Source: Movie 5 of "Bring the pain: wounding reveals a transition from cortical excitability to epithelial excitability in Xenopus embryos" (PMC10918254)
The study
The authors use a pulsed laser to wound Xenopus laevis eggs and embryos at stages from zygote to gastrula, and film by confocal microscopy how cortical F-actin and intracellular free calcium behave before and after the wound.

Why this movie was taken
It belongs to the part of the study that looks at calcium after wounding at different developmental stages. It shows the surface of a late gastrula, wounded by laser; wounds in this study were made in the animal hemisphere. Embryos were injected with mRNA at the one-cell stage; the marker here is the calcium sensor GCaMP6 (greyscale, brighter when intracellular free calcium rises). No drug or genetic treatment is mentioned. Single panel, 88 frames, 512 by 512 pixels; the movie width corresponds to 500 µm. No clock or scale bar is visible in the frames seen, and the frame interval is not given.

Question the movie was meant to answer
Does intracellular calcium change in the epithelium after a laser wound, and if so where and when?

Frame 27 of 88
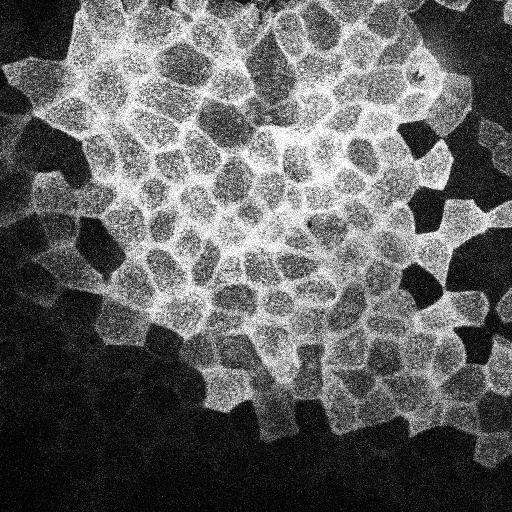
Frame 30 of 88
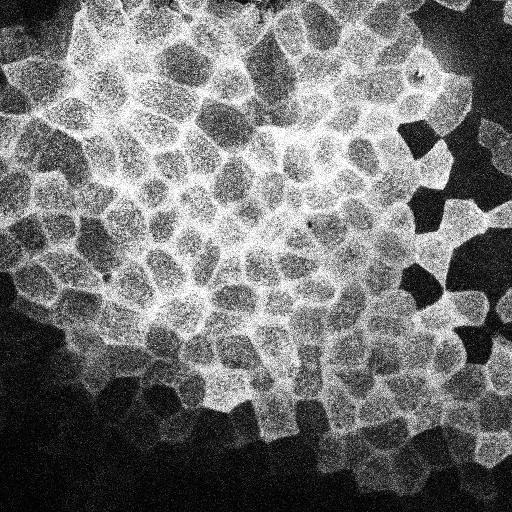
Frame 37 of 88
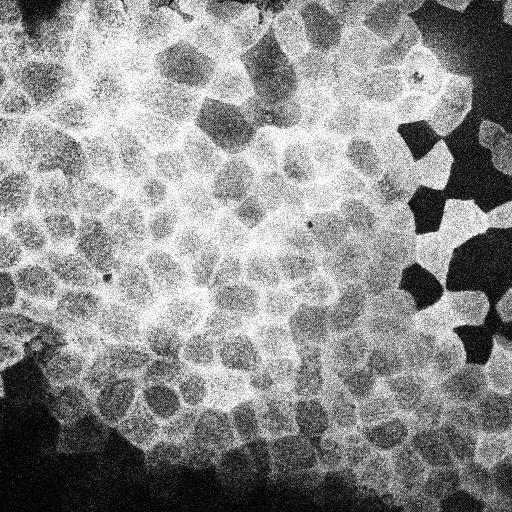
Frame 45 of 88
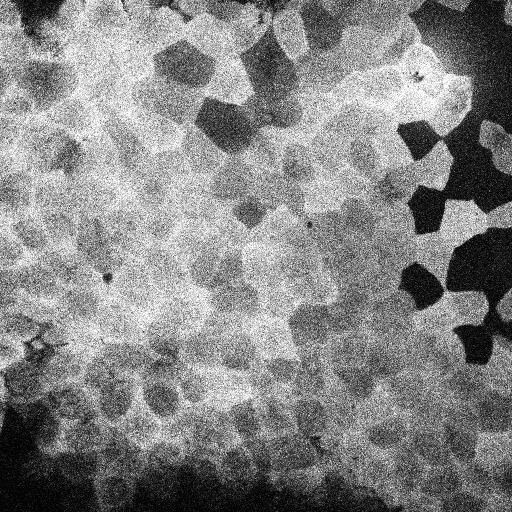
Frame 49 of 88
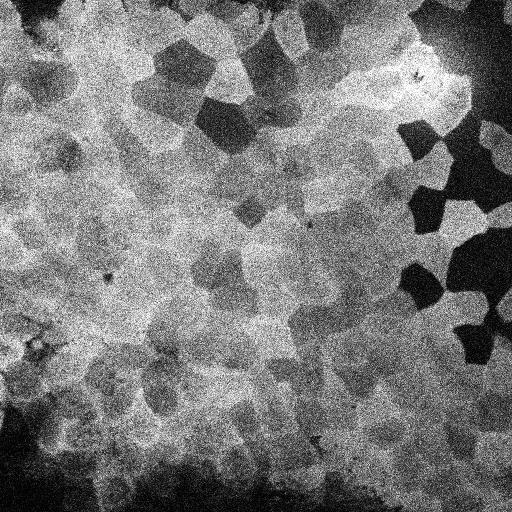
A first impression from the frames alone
A delayed second front of centre filling follows the calcium wave. Seen: just-recruited cells have bright margins and sharply rounded dim centres. The centres then fill and the margin network disappears, in the flank-side sector by about frames 30-35, the middle by 38-43 and the far rim only by about 45-52. The pale margins of frame 1 are hardly recovered by frame 88. The summary treated this as a field-wide fade, but here it seems to travel outward behind the calcium front. Inference: a calcium-triggered apical change, such as flattening, cortical contraction or movement of yolk and pigment, could alter what the optical section samples. Slow calcium equilibration or display saturation are alternatives. Persistence after the calcium signal falls argues against saturation alone.

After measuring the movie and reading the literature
Cell centres light up after the calcium wave
In one wounded frog embryo, skin cells first light up with calcium mainly around their rims, and their dim centres catch up gradually over roughly the next minute, earlier in cells the wave reaches earlier; why this happens is untested.

What is not shown comes first. This is one movie of one embryo; the cause is untested, because there is no z-stack, membrane marker or F-actin channel, and neither other movie opened allows the same measurement.

What is seen: when the calcium wave reaches a cell, the rim is bright and the centre is a rounded dim patch, as it already was faintly at rest. The centre then catches up. In 102 of 107 cells the centre/margin ratio rises after onset. Corrected with sensor-free cells, it goes from 0.56 at two frames to 0.855 at 25, while the absolute gap falls from 55 to 24 grey levels. At equal brightness the ratio is higher on the fall than on the rise in all 90 cells compared. The fill runs inward from the rim.

Does it travel? Yes, but less tidily than the first analysis suggested. That gave slope 0.93 against calcium onset, but its search started at onset. A freer fit, possible in 78 of 107 cells, gave 0.68 (0.42-0.92) and lag 8.6 frames, so a constant lag is not supported. Another onset-free search was unstable, with negative slopes in low-saturation cells; I attribute that to pre-wave noise. Cells under 5% clipped still show the order (n = 31), those under 3% do not settle it (n = 22, p = 0.2). The fill starts at once and is gradual, so 'second front' overstates it. A frame is about 5.4 s by inference from Fig. 5D.

Saturation and simultaneous focus drift fit poorly: estimated clipping bias is about 1%, and a simultaneous synthetic fill gives slope near zero. Late calcium release deeper in the cell and sensor kinetics remain possible.

My reading, inferred, is that an apical change alters what the section samples. The paper's own candidate is apical F-actin, which rises after calcium and moves inward. Fig. S2 shows dark F-actin centres closing as calcium margins dissolve; in Movie 4 junction signal dips as medial signal rises. Against simple contraction, cells hardly move in plane; and Movie 6 cells are centre-bright from onset.

The source paper pictures the fill in Figs S2 and 7A' without describing it in what I read. Apical F-actin and contraction after wound lysate or ATP are known in this tissue. What is left as new is the per-cell timing, and a caution that a soluble sensor filling inward could mean some of the F-actin signal is geometry. The dip at wounding here also occurs in sensor-free cells.

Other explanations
1. Display saturation: 5-6% of margin pixels clipped at peak; simulated mean bias about 1%; ratio stays high when margin clipping is below 1%. Travel survives in cells under 5% clipped (n = 31) but is inconclusive under 3% (n = 22, p = 0.2). 7%.
2. GCaMP saturation or regional off-rates: resting pattern and hysteresis argue against saturation alone; off-rates not excluded. 12%.
3. Slow calcium equilibration or late release deeper in the cell: a gradient does not explain the resting pattern; late release not excluded. 12%.
4. Global focus drift: a simultaneous synthetic fill gives slope -0.02, the data do not; cells stay in register. A tissue z-shift travelling with the wave is not excluded and belongs to the broad explanation. 7%.
5. Out-of-focus light from deep cells: present (sensor-free cells rise 14 to 30), but addition cannot shrink the absolute gap. 7%.
6. Pigment or yolk movement: not separable from flattening; counted in the broad explanation.

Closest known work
Nearest opened: PMC10918254 (source). Same: gastrula wounds, an F-actin response delayed behind the calcium wave and moving inward from junctions. Different: the soluble sensor's centre fill is pictured, not described or measured. Left as new: the per-cell time course, its order behind the wave, and its hysteresis in one movie.
PMC12516192 (opened, passages): lysate/ATP causes transient contraction of Xenopus ectoderm with apical F-actin assembly; no per-cell GCaMP pattern in the passages read. It cites Kim 2014 (PMC4210000), which could not be opened, Joshi 2010 and Arnold 2019, neither opened; any of these could contain the effect.
PMC5140269 (abstract opening only): calcium-mediated actin reset in mammalian cells, with cortical loss, opposite at the cortex.
PMC6560504 (abstract opening only): model of calcium-contraction coupling in embryonic epithelium.
No title or opening returned by my searches describes a travelling centre fill of a soluble calcium sensor.

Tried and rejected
- Onset-free threshold search: slopes 0.39, 1.36, -0.24 and -0.81 by background and subset. It can walk back into pre-wave frames where the ratio is noise over noise, so I replaced it after seeing the result with a logistic fit using only frames with margin at least 25 above background.
- Onset-started half-times: kept but flagged as biased toward slope 1.
- Sensor-free cell areas as a contraction gauge: not steady (cell 1 1086 to 1598, cell 2 7551 to 5393, cell 4 1643 to 1289 px), thresholds shifted as contrast fell; inconclusive.
- First background region included sensor-bearing pixels, dropped.
- Movie 6 cannot test persistence: it subtracts frames 10 earlier.
- Side finding: at the wound frames brightness drops to 0.82 in unreached cells and 0.76 in sensor-free cells, so in this movie the drop is largely optical or detector, not calcium. This does not test the paper's own 'calcium decrease' data. Movie 4's F-actin also dims at about its wound frame.

